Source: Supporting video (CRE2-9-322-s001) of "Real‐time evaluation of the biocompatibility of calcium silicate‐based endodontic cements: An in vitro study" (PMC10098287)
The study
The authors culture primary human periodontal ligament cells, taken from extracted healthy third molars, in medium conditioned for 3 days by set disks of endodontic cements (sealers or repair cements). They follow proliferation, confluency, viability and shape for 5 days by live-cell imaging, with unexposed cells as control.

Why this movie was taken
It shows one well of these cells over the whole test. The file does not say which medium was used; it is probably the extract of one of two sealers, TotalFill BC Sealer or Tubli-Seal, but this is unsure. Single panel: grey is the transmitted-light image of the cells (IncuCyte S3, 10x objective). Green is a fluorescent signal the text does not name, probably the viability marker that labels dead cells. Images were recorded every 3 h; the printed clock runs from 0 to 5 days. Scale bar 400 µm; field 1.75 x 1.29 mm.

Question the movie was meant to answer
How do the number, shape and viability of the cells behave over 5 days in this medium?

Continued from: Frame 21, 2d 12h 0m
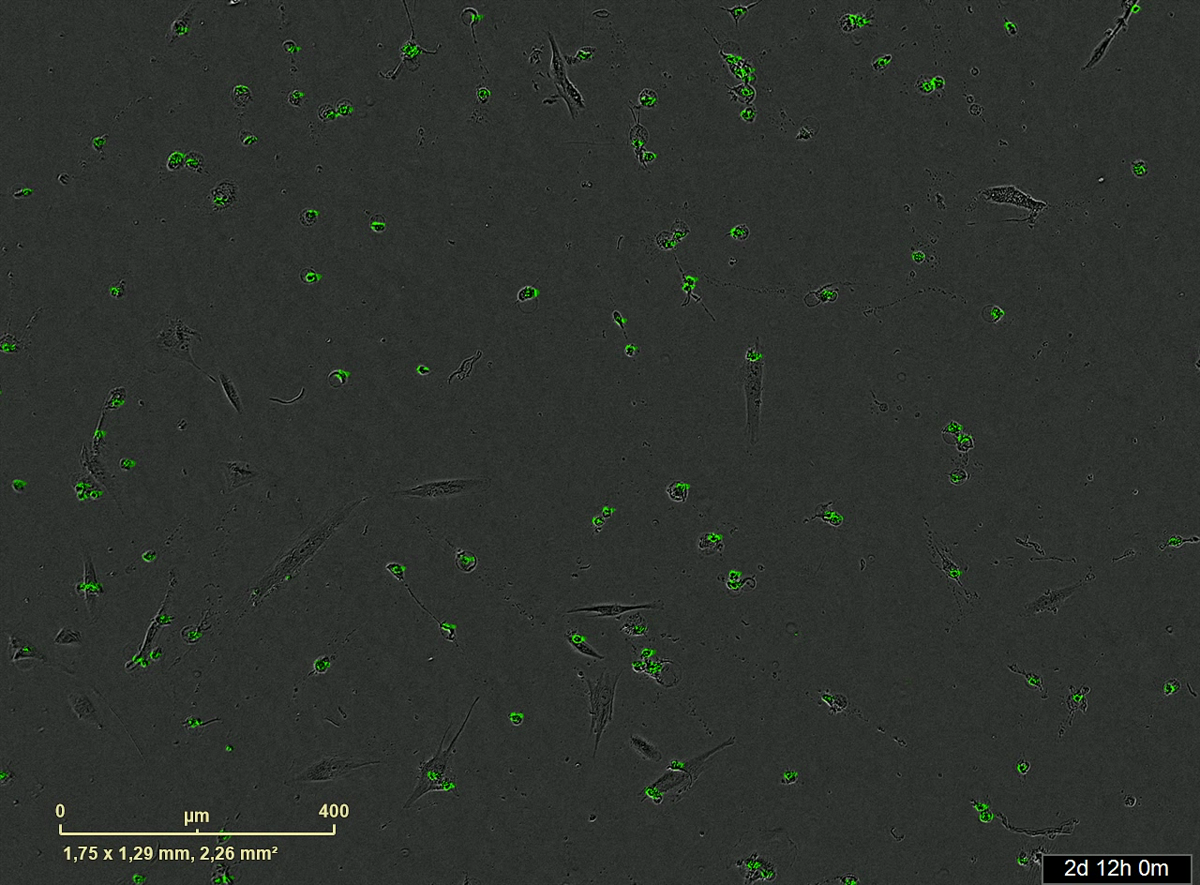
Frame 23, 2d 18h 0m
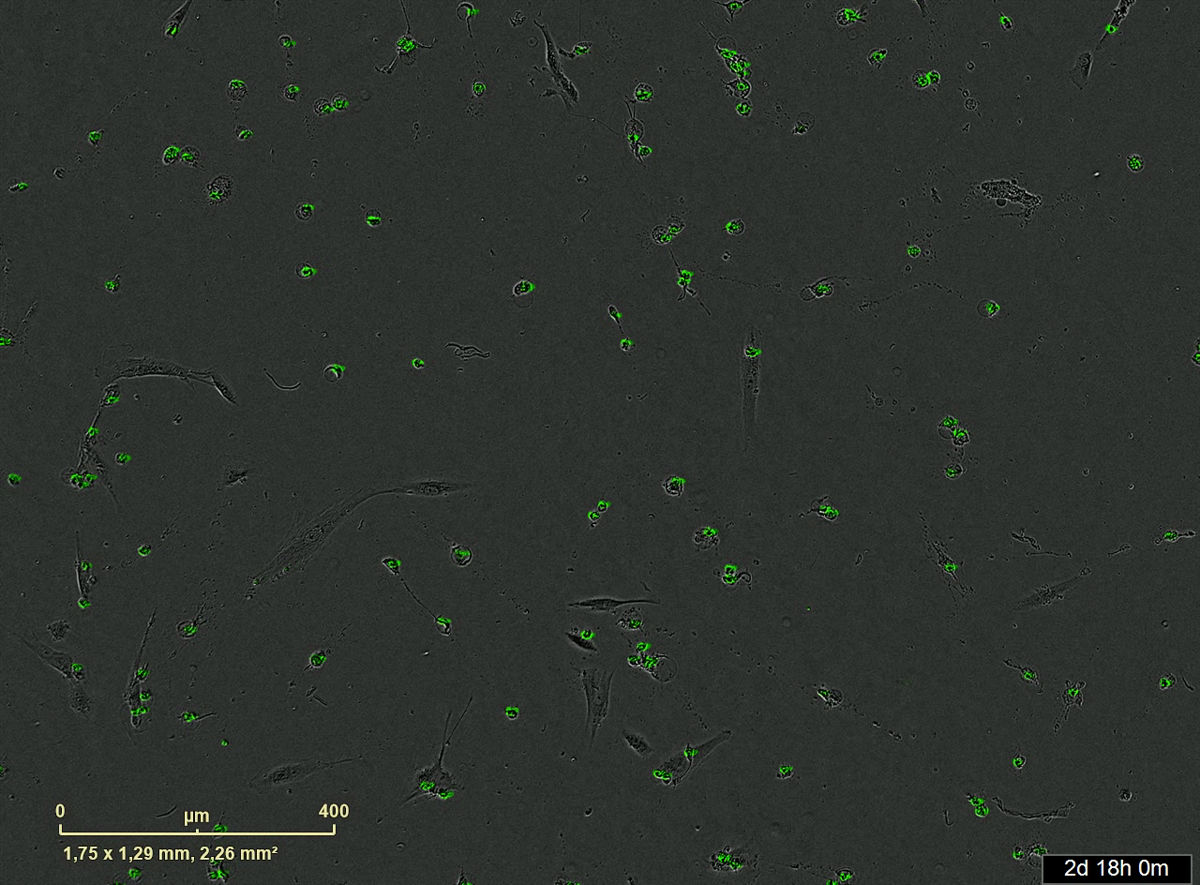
The survivors are elongating and making cell-to-cell contacts, while some neighbours still deteriorate. The large streaked cell renews its earlier contact: still short of the spindle beside it at 2d 12h, it approaches by 2d 15h and is joined to it by a thin, curved process at 2d 18h. At left, the fanned cell first compacts, then stretches into a long arch that meets its small partner, so its spreading was a passing phase. Such contacts probably use cadherins, but the movie cannot show junctions.

The marker-bearing cell at the left edge lengthens and moves inward with its signal, making a carried corpse likelier than its own membrane failure. The left-hand spindle also re-extends with its dead cargo.

At the lower right border, a cell still spread at 2d 9h and contracted at 2d 12h gains the marker by 2d 15h. The granular cell at upper right becomes ragged and blebbed yet stays unlabelled, suggesting cortical collapse before any rupture. At the top right, an unlabelled body separates from a labelled one; detachment or tearing is likelier than division.

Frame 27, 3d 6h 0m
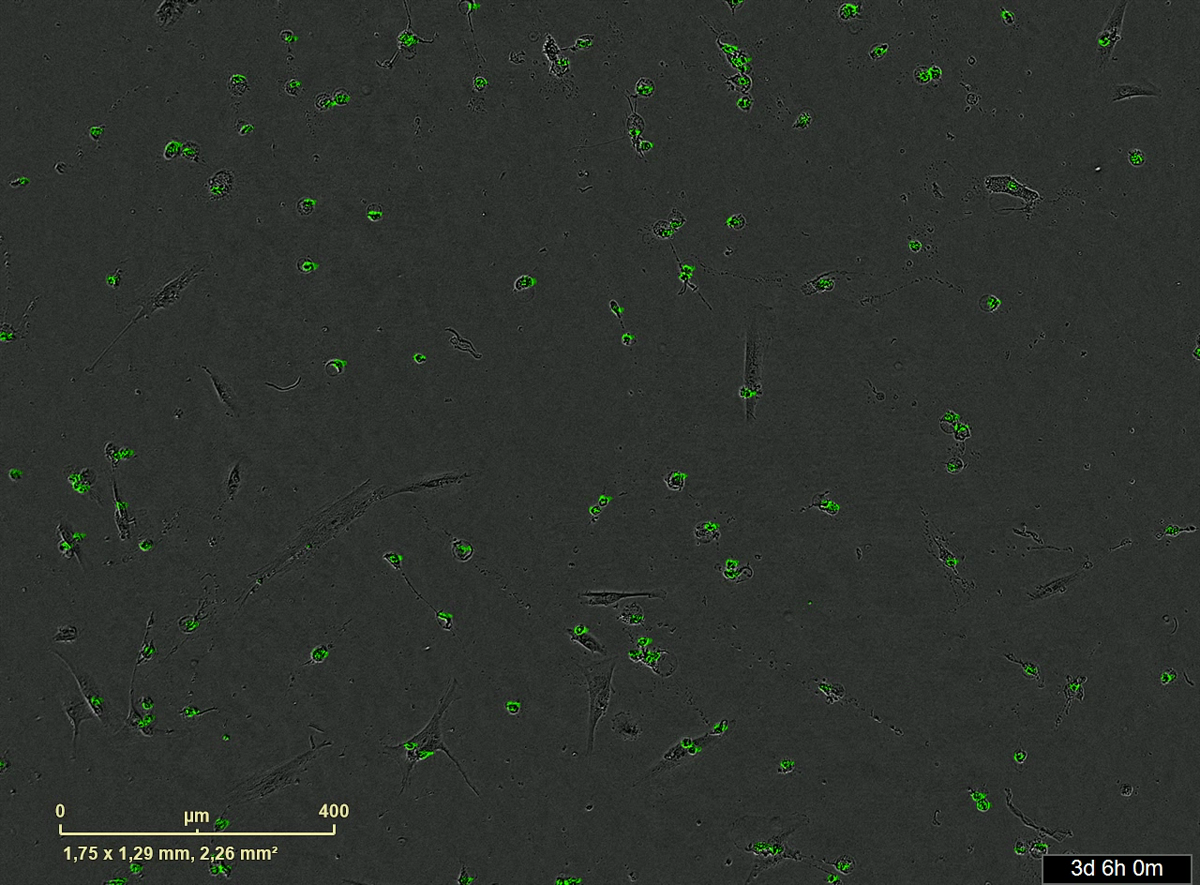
The survivors remain motile, but late death is still taking some of them. At left, the arched cell keeps contact with its small partner until 2d 21h, then separates by 3d 0h and crawls away, its long tail evidence of working adhesion and contraction. The ragged granular cell at upper right gains the marker by 2d 21h, about 9 h after it began to contract, so its cortex collapsed before its membrane leaked. Near the top, two unlabelled bodies, probably overlapping cells, take the same course one after the other: the lower one blebs by 2d 21h and gains the marker by 3d 3h, while the upper one has shrunk but is still unlabelled at 3d 6h.

One left-hand spindle pulls free of a labelled clump by 3d 3h, keeping one labelled body, so at least the shed corpses were stuck on rather than engulfed. On the central spindle, the corpse of its former partner shifts about 50 µm along the cell within 3 h.

At top right, the separated unlabelled body spreads and moves, making tearing less likely than I suggested; two cells parting now fits better. The small lower-central spindle has rounded, unlabelled; retraction or mitosis is possible. No division is convincing.

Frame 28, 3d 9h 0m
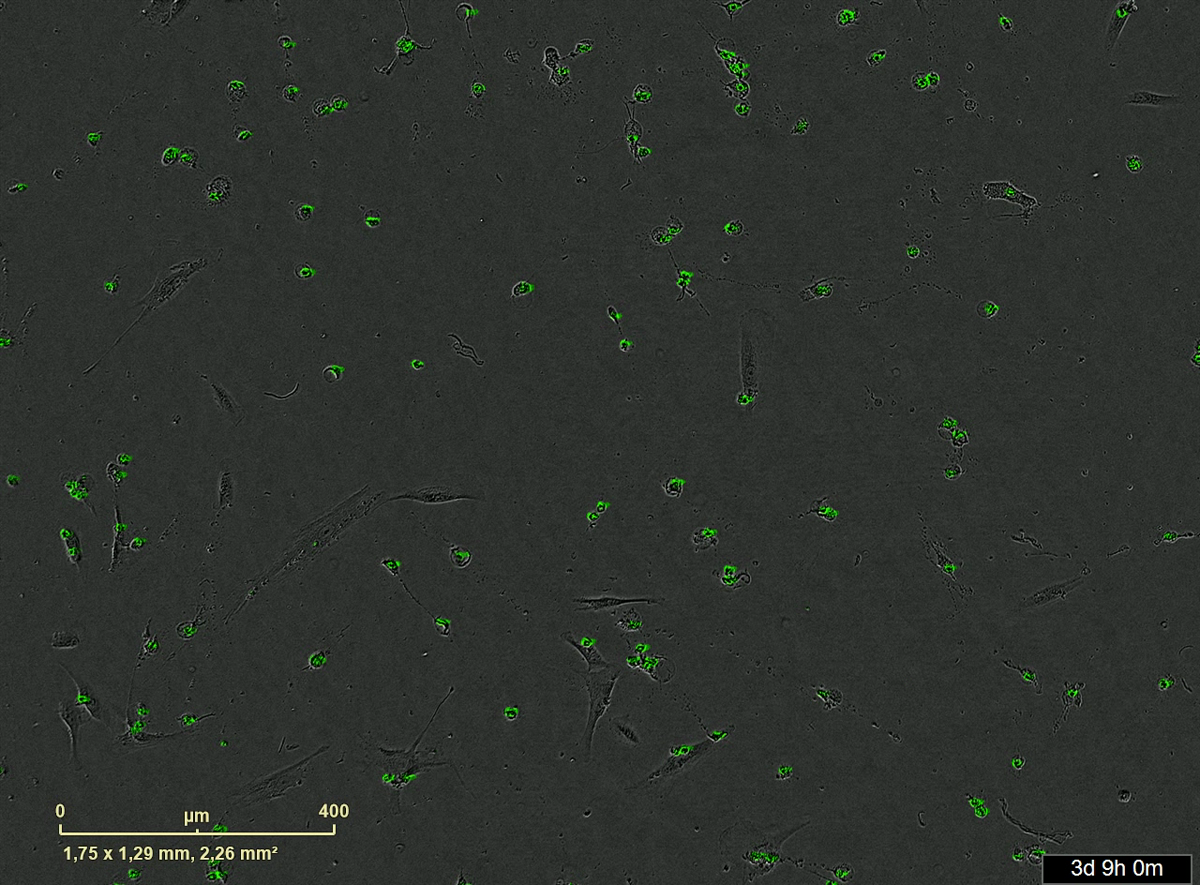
The survivors keep reshaping by protrusion and retraction, and I see no clear new membrane failure in this interval. The small lower-central cell that had rounded by 3d 6h is drawn out again as one short, unlabelled spindle. Its rounding was therefore probably a passing retraction; a completed mitosis should have left two daughters.

Just above it, a compact cell carrying a labelled body spreads past that body and reaches the broad cell below. The branched lower cell shifts its body and dead cargo roughly 40 µm, leaving a long, thin process behind; this fits contractile forward movement with delayed tail release. The central spindle draws in its lower end up to its attached corpse, while the partner of the large streaked cell broadens into a two-ended spindle without losing contact.

Not all gain ground: two marker-bearing cells at left shorten. Near the top, the upper body beside the newly labelled one swells into smooth blisters while still excluding the marker, so its cortex is failing ahead of its membrane. Growth remains undemonstrated.

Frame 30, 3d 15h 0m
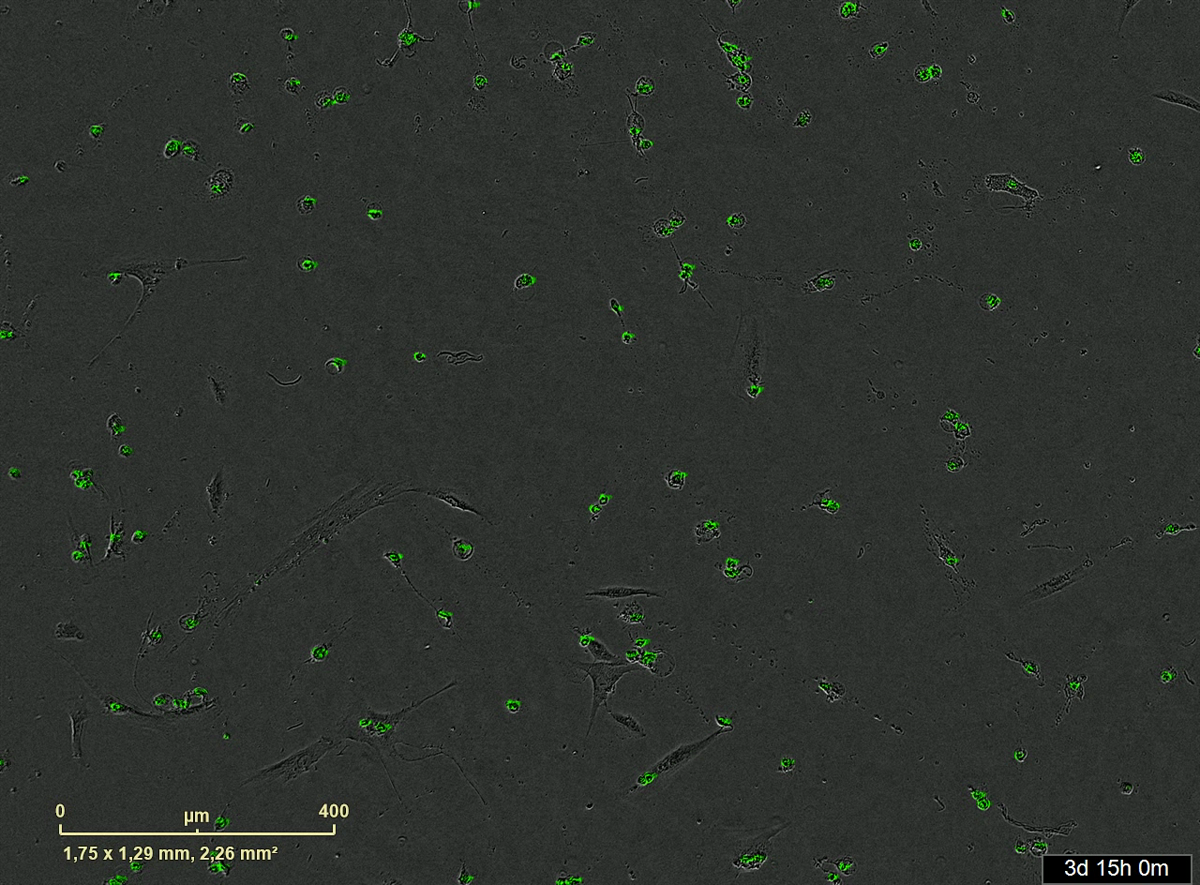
The survivors are using this interval to extend, join neighbours and move dead cells about, but late death still claims one. Near the top, the blistered upper body gains the marker by 3d 12h, 9 h after the body beside it, so these two neighbours failed separately and each collapsed before it leaked.

At lower left, a marker-bearing cell first stretches by 3d 12h toward a labelled clump, then brings its body and cargo inward along that path. It ends as a thin, curved cell beside the clump while its former neighbour stays behind. This order fits protrusion, adhesion and then contraction.

The branched lower cell broadens, and its corpses pass from its edge to over its centre. A streaked spindle meanwhile lengthens to touch it. On the lower-central spindle, a labelled body travels about 75 µm to one end over 6 h, so it probably still rides on the surface, though intracellular transport is not excluded.

The broad upper-left spindle becomes three-armed, one arm reaching a labelled body, so contact with corpses continues. The large streaked cell advances along its partner, keeping contact. I see no convincing division: the cells occupy more substrate without visible proliferation.

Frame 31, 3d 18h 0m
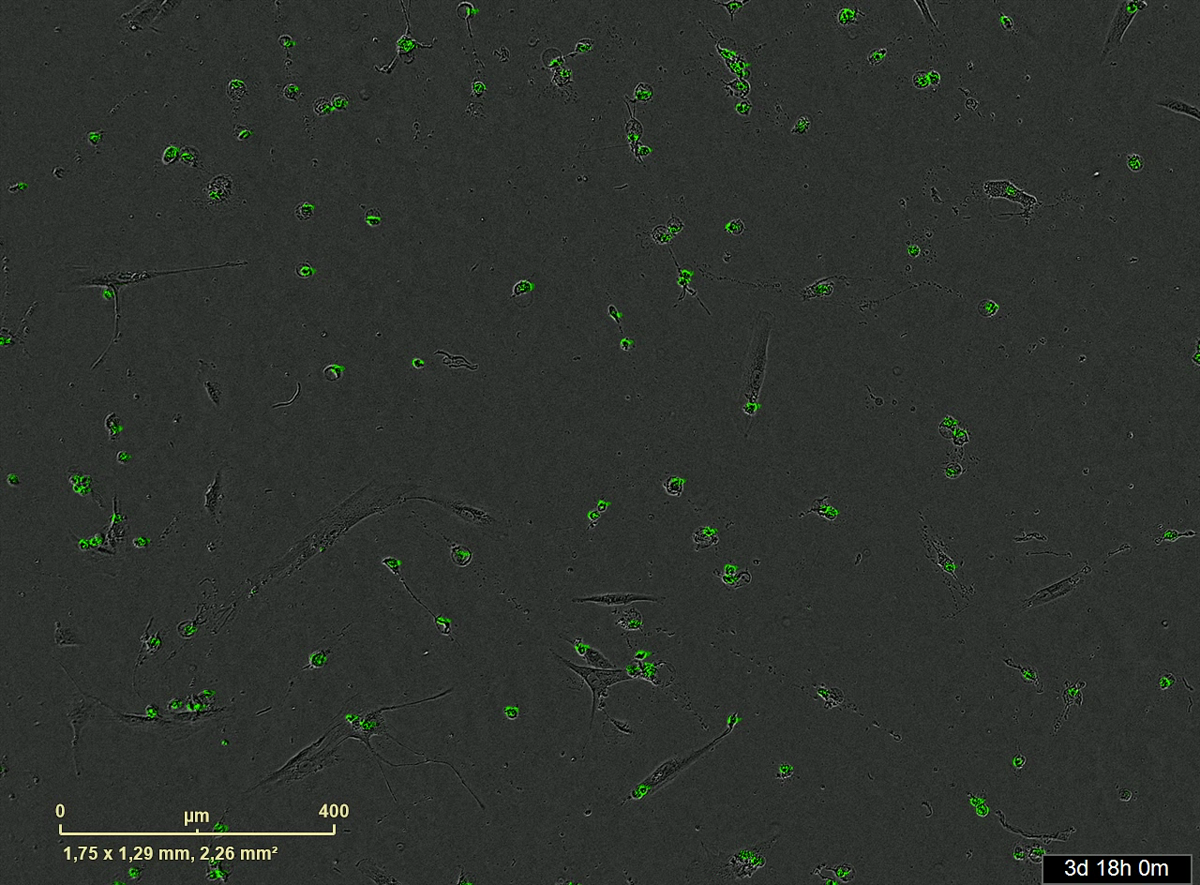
The survivors keep crawling and remodelling, and I see no clear new membrane failure or convincing division. The three-armed upper-left cell draws its body into line with two opposing arms and extends well past the labelled corpse. The corpse itself has shifted by about 17 µm to the base of the downward arm, so it is probably attached to the cell and moves as the arms rearrange.

At lower left, the thin curved cell slides beneath the labelled clump, its marker-positive body moving about 50 µm with it. Above it, another marker-bearing cell broadens until it meets neighbouring labelled bodies, probably gathering them by contraction. The central spindle broadens and lengthens again, so its earlier shortening was temporary.

The broad lower-central cell sends out a new process, whereas the small spindle beside it shrinks, unlabelled, leaving a thin strand; repeated retraction suggests its adhesion is insecure. Cells show more fully at the top edge, but the field itself shifted by about 10 µm, so this is weak evidence for immigration and none for proliferation.

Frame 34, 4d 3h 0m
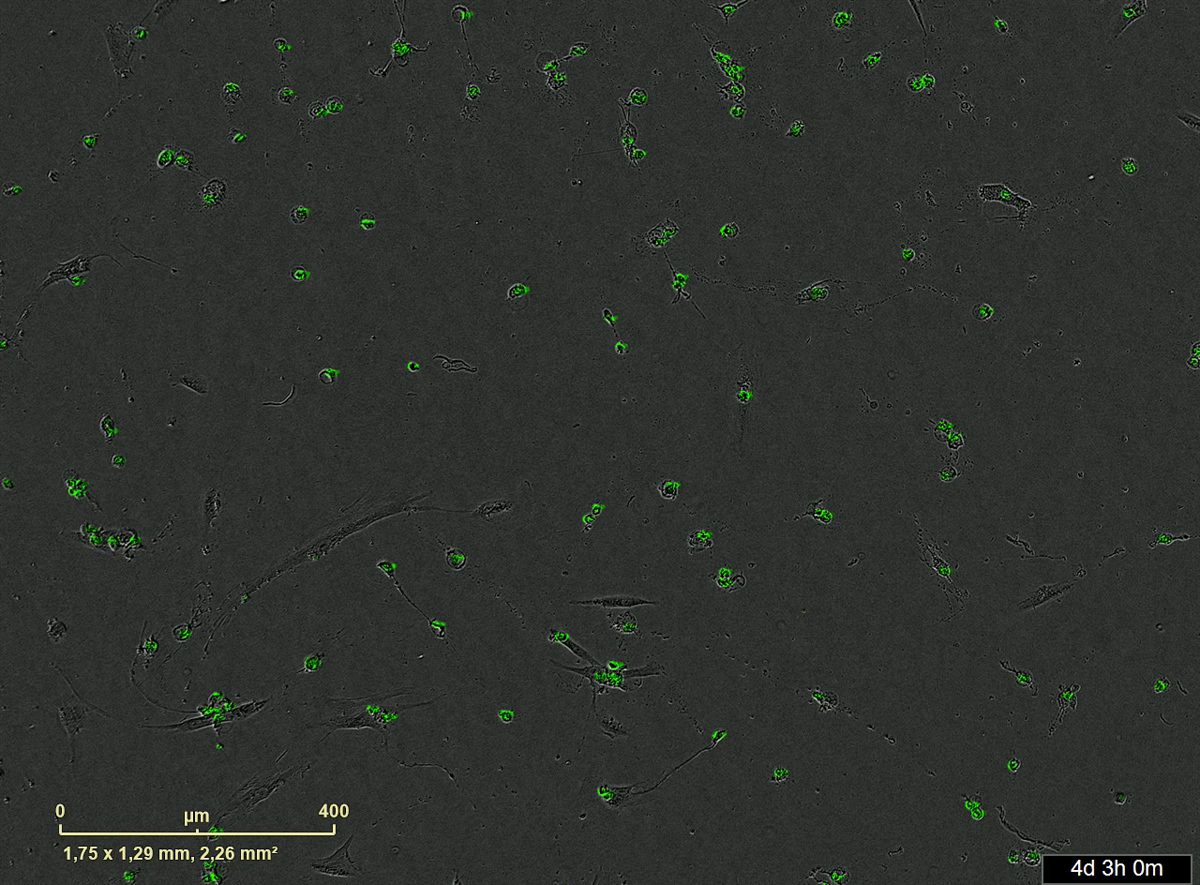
The survivors are still crawling, mostly by pulling in and releasing what trails behind, and I see no clear new membrane failure or convincing division. The three-armed upper-left cell draws its body some 60 to 80 µm to the left and leaves a thin strand. Its labelled body travels with it, which strengthens the case that this corpse is attached.

The branched lower cell and the streaked spindle part by 4d 0h, and part of the branched cell's long process stays behind as an isolated strand, so contraction or failed tail release probably tore it. The lower-central spindle pulls its body to one end but keeps a fine tether to the corpse at the other.

The broad lower-central cell and the lower-left cell extend arms on both sides of their dead clumps, now over their centres. The central spindle thins and shrinks, unresolved. Cells enter from the upper-left and lower borders while a corpse-carrying one leaves below, so local counts partly reflect traffic.

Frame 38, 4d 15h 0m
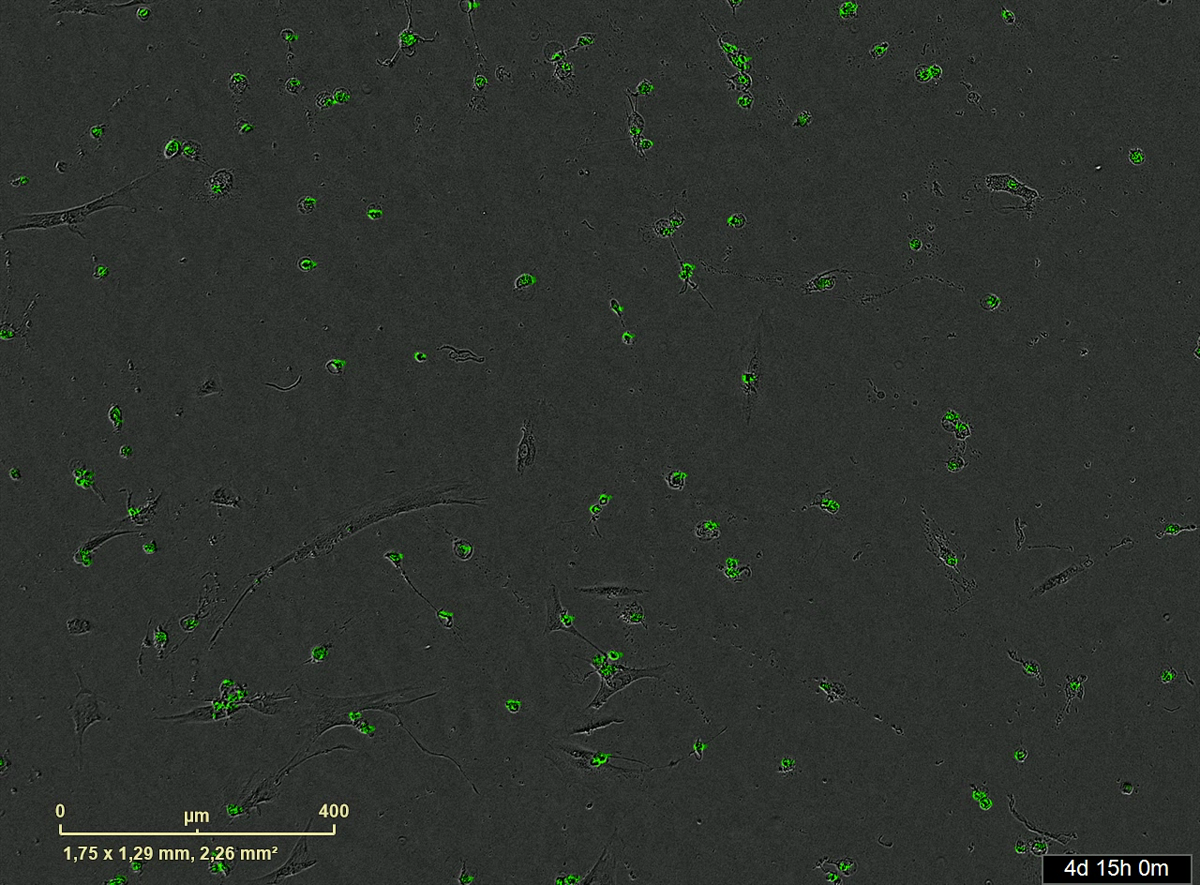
The survivors are still remaking their contacts, and I see no clear new membrane failure or convincing division. The large streaked cell and its partner, joined since about 2d 18h, part by 4d 9h. The partner crawls roughly 85 µm away while the streaked cell broadens its freed end, so the contact was separable and both keep working actin and adhesions.

At upper left, the three-armed cell stretches into a long spindle and leaves its labelled body behind, so that corpse was only loosely attached. The lower-central spindle respreads while its tether fades and the corpse at the far end shifts toward it, as expected if the tether carried tension. At lower left, a thin cell draws out of the labelled clump as its corpses separate.

The broad lower-central cell turns its arms into a triangular sheet, and the central spindle, unresolved before, lengthens again. After more than four days, motility has returned in these cells, but the population has not visibly regrown.

